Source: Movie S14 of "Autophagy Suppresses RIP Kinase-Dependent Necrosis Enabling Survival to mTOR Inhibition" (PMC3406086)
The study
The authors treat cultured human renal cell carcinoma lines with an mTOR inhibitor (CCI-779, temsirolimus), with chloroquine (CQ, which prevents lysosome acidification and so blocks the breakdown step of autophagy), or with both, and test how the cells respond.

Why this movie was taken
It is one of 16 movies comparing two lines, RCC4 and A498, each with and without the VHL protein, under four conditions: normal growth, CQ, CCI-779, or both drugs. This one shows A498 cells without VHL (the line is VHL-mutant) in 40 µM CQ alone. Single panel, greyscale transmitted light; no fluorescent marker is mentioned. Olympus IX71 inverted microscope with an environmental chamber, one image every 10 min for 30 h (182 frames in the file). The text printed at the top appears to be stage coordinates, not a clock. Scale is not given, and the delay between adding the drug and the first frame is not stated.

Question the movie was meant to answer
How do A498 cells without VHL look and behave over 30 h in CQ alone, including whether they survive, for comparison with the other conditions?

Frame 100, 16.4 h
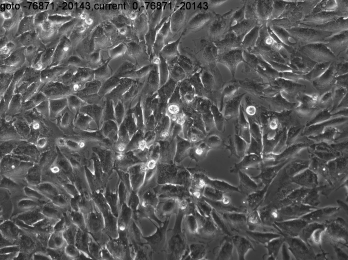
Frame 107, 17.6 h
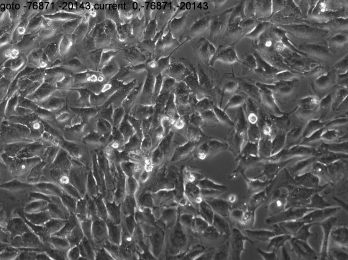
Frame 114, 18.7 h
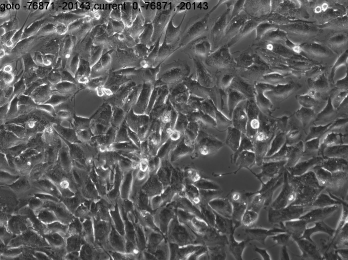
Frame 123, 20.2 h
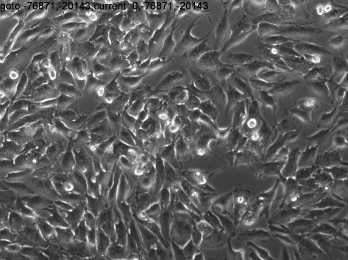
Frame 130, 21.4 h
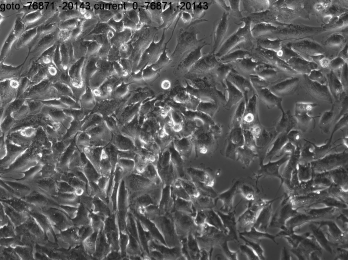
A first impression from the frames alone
Corpse-like bodies stay parked on living cells for over 12 h, and one becomes a rosette. Seen: one small refractile body stays at nearly the same place from about 15.4 h to at least 29.0 h while the gap beside it opens and closes. A second body, present by 17.6 h, stays in place to 30.0 h and becomes a cluster of three or four bodies by about 24.5-28.8 h. Neither disappears. Known: epithelial neighbours often engulf apoptotic bodies and digest them in lysosomes, the step chloroquine should impair. Inference: remnants may be engulfed but undigested, or tethered to the surface and not engulfed. The growing rosette suggests fragmentation in place or gathering of corpses by moving cells.

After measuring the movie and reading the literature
Dead-cell remnants ride on living cells for hours
In one film of kidney cancer cells given chloroquine, at least 16 bright remnants of dead cells stay on or inside moving neighbours for more than 9 hours and some are gathered together; a few last as long without the drug, so the drug's part is unproven.

What could not be tested comes first. Phase images cannot tell a remnant inside a cell from one lying on it; there is one field per condition, and no washout. The replicate comparison that could be made, the VHL-restored pair, showed no chloroquine effect on persistence (S10 against S9, p=0.86).

Cells that die in culture are often taken up by neighbours and digested in acid lysosomes, a step chloroquine should block. The first reader saw two refractile bodies that seemed to stay on living cells for over 12 h. Both are there. The upper is tracked for about 15 h and the main rosette body for about 20.7 h. They are not parked: they wander 106 and 171 px for 25 and 17 px net. The rosette grew partly by gathering. A separate body tracked from frame 22 was carried about and joined at frames 142-149. That is one event; two other members have no clear origin.

The behaviour is common in this film. Of 22 automatic tracks lasting at least 9 h, I accepted 16 as clear remnants in a shuffled but not fully blind gallery. In the second chloroquine film it was 5 of 5; without chloroquine, 5 of 7 across three films. One small body in the temsirolimus film is tracked for about 23 h. Long residence therefore does not need chloroquine, which meets part of the reader's own refutation.

Is it more frequent with the drug? In S14, yes: 27% of tracks of at least 2 h survive to 9 h, against 7-10% in the three films without it (p=0.0001 against S13, 0.014 against S15, but 0.09 against S9). S10 gives 11%, like the controls, and differs from S14 (p=0.027). More death, or a difference between fields, could explain this.

Are the remnants held by cells? Several lie within a cell outline. In 13 of 19 tracks motion matches nearby texture better than distant texture; in 6 it does not, including the body that joined the rosette. I favour remnants held by neighbours, probably engulfed. Failed digestion is inference.

The source paper uses the films only for killing by the drug pair; word searches found no mention of corpses. Fig S1B shows such fields without comment, and Fig S1A supports a block of autophagic flux at this dose. The nearest paper opened, PMC4922577, shows epithelial corpse processing through acidified compartments in flies. What remains new is the long residence and transport in A498 cultures: a new case of a known kind.

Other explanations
1. Adherent surface corpses, not internalised (about 35% for most bodies). For: a free bright speck lies in the gap beside the rosette at frames 126-136; untreated remnants can last 9-10 h. Against: enclosure by a cell outline in several cases, though only in projection.
2. More death in CQ gives more long tracks, with no change in clearance (about 40%, and may add to any other cause). For: more detections in CQ; S10 survival equals controls. Against: S14 survival to 9 h is 0.27 against 0.07-0.10 in three films without CQ.
3. Field-to-field difference unrelated to CQ (about 20%): one field per condition and S14 differs from S10 (p=0.027).
4. Live rounded cells or tracker identity swaps: true of some tracks (a check rows 0, 4, 13), not of the two named bodies.
5. Entosis or live cell-in-cell: possible for some; not testable here.
6. Focus drift or frozen frames: rejected.

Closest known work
Nearest opened: PMC4922577 (passages). Drosophila follicle epithelium engulfs dying germline and processes it through Rab5, Rab7 and acidified compartments. Same: epithelial cells process corpses through acidification. Differs: fly tissue, genetics, no chloroquine, no residence times. Left as new: long residence and transport of remnants in A498 cultures, with one gathering event, by phase imaging only.
Listed only, not opened: PMC11390485 (hair follicle stem cells digest corpses); PMC5712531 (review, non-professional phagocytes); PMC8769646 (C. elegans neighbours, autophagosome help); PMC11581207 (polar body corpse breakdown); PMC7189491 (chloroquine alkalinises lysosomes).
KIM-1-dependent uptake by renal epithelium is recalled, not verified. Six title/abstract queries found no report of chloroquine-prolonged corpse residence in renal carcinoma cultures; that is a limited search.

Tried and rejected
Strictly stationary bodies: rejected (path 106-178 px). Fragmentation as the only source of the rosette: rejected, as a separate older body joins. Absence without CQ: rejected; 5 of 7 long tracks in S13, S15 and S9 pass the gallery, and one small S15 body is tracked from frame 40 to 180, about 23 h. A uniform CQ effect on persistence: not supported (S10 against S9 p=0.86). Co-motion as proof of attachment: not accepted, since 6 of 19 tracks go the other way. Shuffle null for >=2 h tracks: uninformative, as it matches or exceeds the observed count in most movies; it separates at >=6 h. Absolute threshold: unusable for low-contrast S9. S16 dropped as a CQ replicate because its monolayer collapses.

